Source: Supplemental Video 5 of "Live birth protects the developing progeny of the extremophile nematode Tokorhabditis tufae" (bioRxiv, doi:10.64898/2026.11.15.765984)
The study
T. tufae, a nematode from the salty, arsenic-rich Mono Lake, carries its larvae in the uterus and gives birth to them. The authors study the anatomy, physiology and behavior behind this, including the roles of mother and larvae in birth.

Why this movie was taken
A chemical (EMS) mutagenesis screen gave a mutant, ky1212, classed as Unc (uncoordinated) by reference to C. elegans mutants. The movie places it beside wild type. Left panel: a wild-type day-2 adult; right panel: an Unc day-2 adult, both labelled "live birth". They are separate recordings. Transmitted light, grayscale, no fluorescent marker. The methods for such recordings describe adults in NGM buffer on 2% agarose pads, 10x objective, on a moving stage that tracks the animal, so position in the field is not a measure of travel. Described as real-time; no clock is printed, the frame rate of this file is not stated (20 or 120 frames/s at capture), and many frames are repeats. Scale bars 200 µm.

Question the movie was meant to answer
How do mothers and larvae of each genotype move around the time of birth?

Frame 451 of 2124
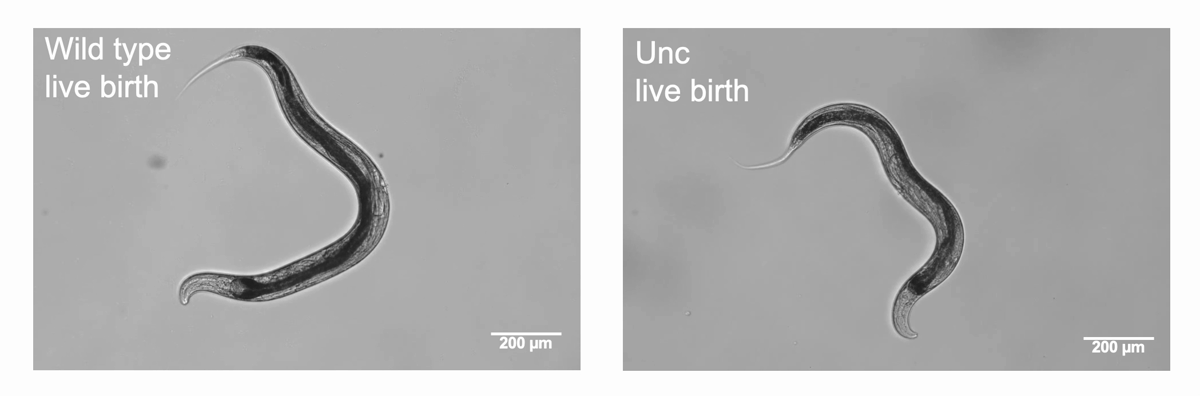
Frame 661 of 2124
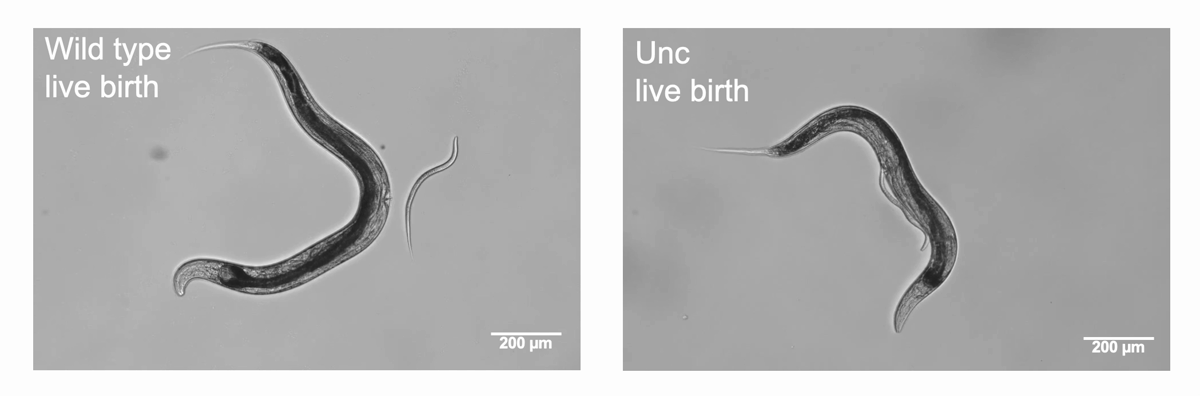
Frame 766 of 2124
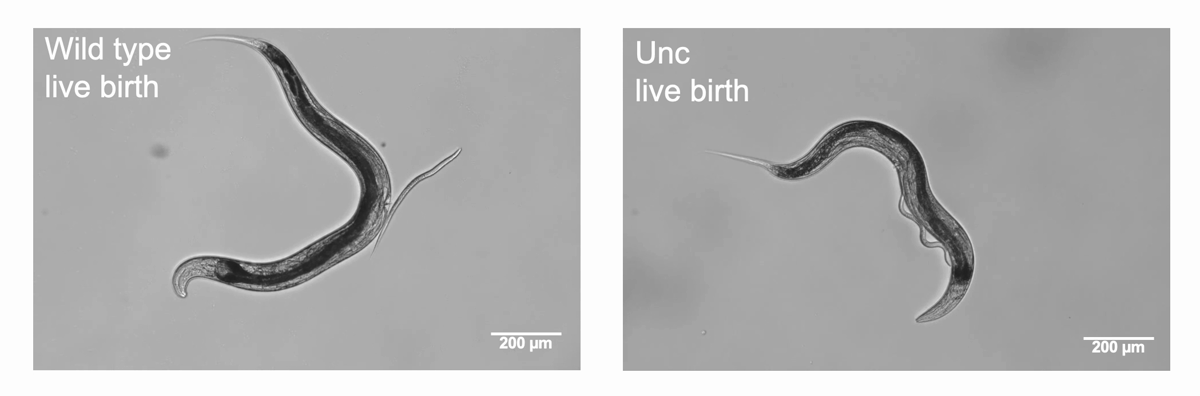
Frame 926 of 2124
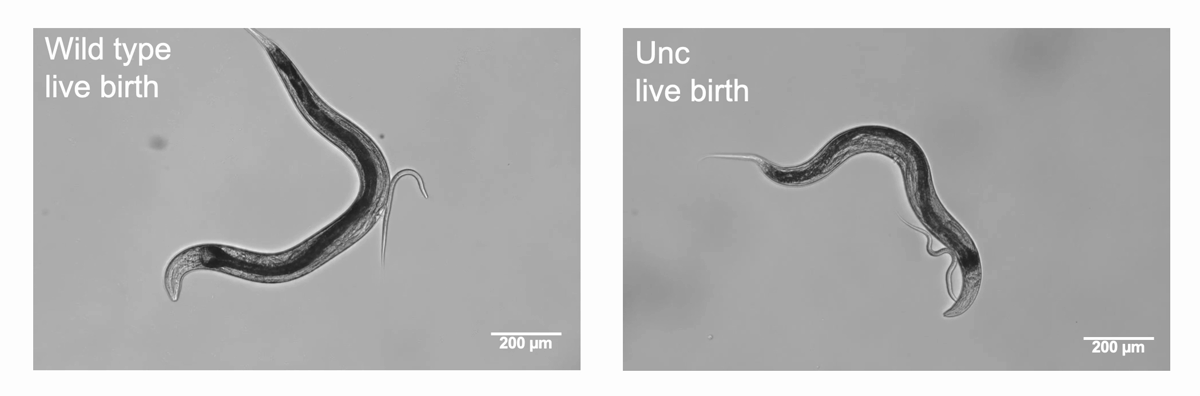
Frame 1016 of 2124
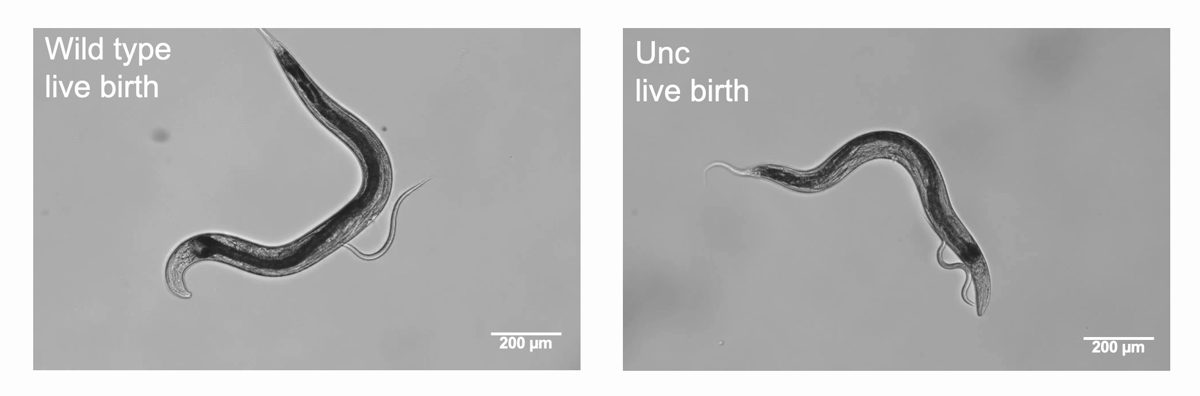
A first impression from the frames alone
Larvae leave the vulva much faster than they later move, most strikingly in wild type. The wild-type larva goes from a tip at about 621 to fully free by 629. That is a body length of roughly 0.35-0.4 mm in about 8 frames, or some 45 µm per frame. The freely swimming wild-type larva covers about 0.6 mm between 1605 and 1749, or about 4 µm per frame, with one bend per roughly 40-50 frames. Exit is therefore about ten times faster than swimming and is over in a fraction of one swimming cycle. Even the slower Unc emergence (about 40 frames, near 9 µm per frame) beats that larva's later progress. Ordinary undulation alone is a poor explanation. Internal pressure, uterine or vulval squeezing, or recoil of a folded larva fits better, with the Unc difference reflecting a weaker push, more friction or less larval help. Body-wall traction inside a narrow tube could be more efficient than swimming, so larval force is not excluded. Both rates assume one uniform playback rate.

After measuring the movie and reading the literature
Worm larvae burst out of living mothers
In a live-bearing nematode, all four wild-type larvae filmed leaving living mothers burst out within a few video images, one of them at least twelve times faster than it later swam, while the single larva filmed leaving a dead mother crept out by wriggling; what supplies the push was not tested.

The cause of fast birth could not be tested here: no movie measures or removes pressure alone. What can be counted is speed.

A Tokorhabditis tufae mother holds ready larvae behind a small closed vulva. All four independent wild-type births from living mothers are bursts lasting a few images. In the main movie the larva is at most a tip at frame 621, a third out at 625 and free at 629 (2). It is 0.41 mm long (26), so it leaves at 52 µm per frame or more. The same larva later swims 0.55 mm in 128 frames, 4.3 µm per frame (36, 37). Exit is at least twelve times swimming, in the one larva where both were measured, and several times my rough estimate of its body-wave speed.

Playback is an unlikely cause. Video 3 carries a clock, and its new images come every 8.3 ms as a 120 fps camera gives (36). The tip travels 0.27 mm in 0.108 s: 1-2 mm/s at first, 3-8 mm/s at the end. It then stops with the thin tail caught until about 0.31 s (20, 36).

The one birth from an SDS-killed mother differs. The larva creeps out over more than 100 frames at about 3 µm per frame, bends passing through the vulva (17, 26, 33); the living mother in the same file takes 6-8 frames (18). Detergent damage to larva or vulva is not excluded, and the panels may play at different rates (32).

The one Unc birth has two phases: about 3 µm per frame for 32 frames, then about 26 µm per frame for 12 (3, 36), with noisy lengths. I did not track that larva later, so the reader's claim that Unc exit beats its own travel is untested.

I favour maternal internal pressure as the main drive, at about even odds. Against it: the larva emerges curved in two of four living births (15, 16), speed rises late in Video 3, and both also suit recoil of a folded larva, though straightening supplies only about a third of a body length. A slow larva-driven entry, seen in Unc, is not evident in three of four wild-type births.

The paper plots vulval opening under 0.1 s (22) and shows by birth counts that mother and larva both matter (24, 27). The parts I opened give no exit speed or pressure mechanism (4, 9, 21, 25); Fig. 1 and Supp. Figs 1-7 were not viewed as images. In C. elegans, pressure is already held to power egg release (34, 38). What is left as new is one speed comparison and one slow birth from a dead mother. Many births at 120 fps from live, osmotically shrunken, punctured and killed mothers would decide.

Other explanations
(a) Recoil or straightening of the S-folded larva, about 0.25 as main drive. For: tortuosity about 1.5 before birth (23), curved emergence in Videos 1 and 2, late acceleration and tail flick in Video 3 (15, 16, 20, 36). Against: straightening extends span by only about one third of body length; the dead-mother larva does not recoil out. (b) Larval undulation gripping the tube, about 0.1 for the burst: exceeds the estimated wave speed, but a brief fast larval stroke is not excluded. It fits the SDS birth and the slow Unc phase. (c) Vulval muscle squeezing, about 0.05: small muscle ring, no earlier contraction (22). (d) Playback or dropped frames, about 0.05: the clocked movie argues against. (e) In the SDS case the difference comes from detergent damage or a vulva that does not relax, not lost pressure: about 0.4 for that single comparison, untested. The cause of the slow Unc phase (larva, mother, vulva or chance) cannot be told from 1 birth.

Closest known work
Nearest, opened: PMC12633729 (34, 38), C. elegans egg laying: vulval muscles open the vulva and a high-inside hydrostatic pressure gradient powers egg release; high osmolarity delays release. Same: proposed pressure drive through an opened vulva. Differs: passive eggs and X-shaped opening muscles. Left as new: exit speed of a live larva against its own swimming (1 larva), and slow transit from a killed mother (1 birth). PMC8363662, opened at vulva and birth passages (35): T. tufae is obligately live-bearing, with birth rates; no birth kinematics in those passages. Search abstracts only: PMC10325857 (28), PMC5142809 and PMC10987095 (30). Searches 28-31 and 39 returned no paper on larval exit speed.

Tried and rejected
SDS larva tracking after birth failed because background subtraction broke as the field shifted (36), so its exit could not be compared with its own later speed; the masked length series (26) worked. First wild-type track locked onto the mother and other objects (32), was redone (36; rows with area about 935 are the scale bar and are discarded). First Video 3 tip track locked onto the mother's head (32), redone in a restricted strip (36). Automatic Video 2 and Video 3 skeleton lengths (26) overshoot or merge with the mother and are not used for speeds. Unc later travel not tracked. Maternal narrowing not measured, since volume loss follows from any mechanism. Main-file frame rate not recovered.

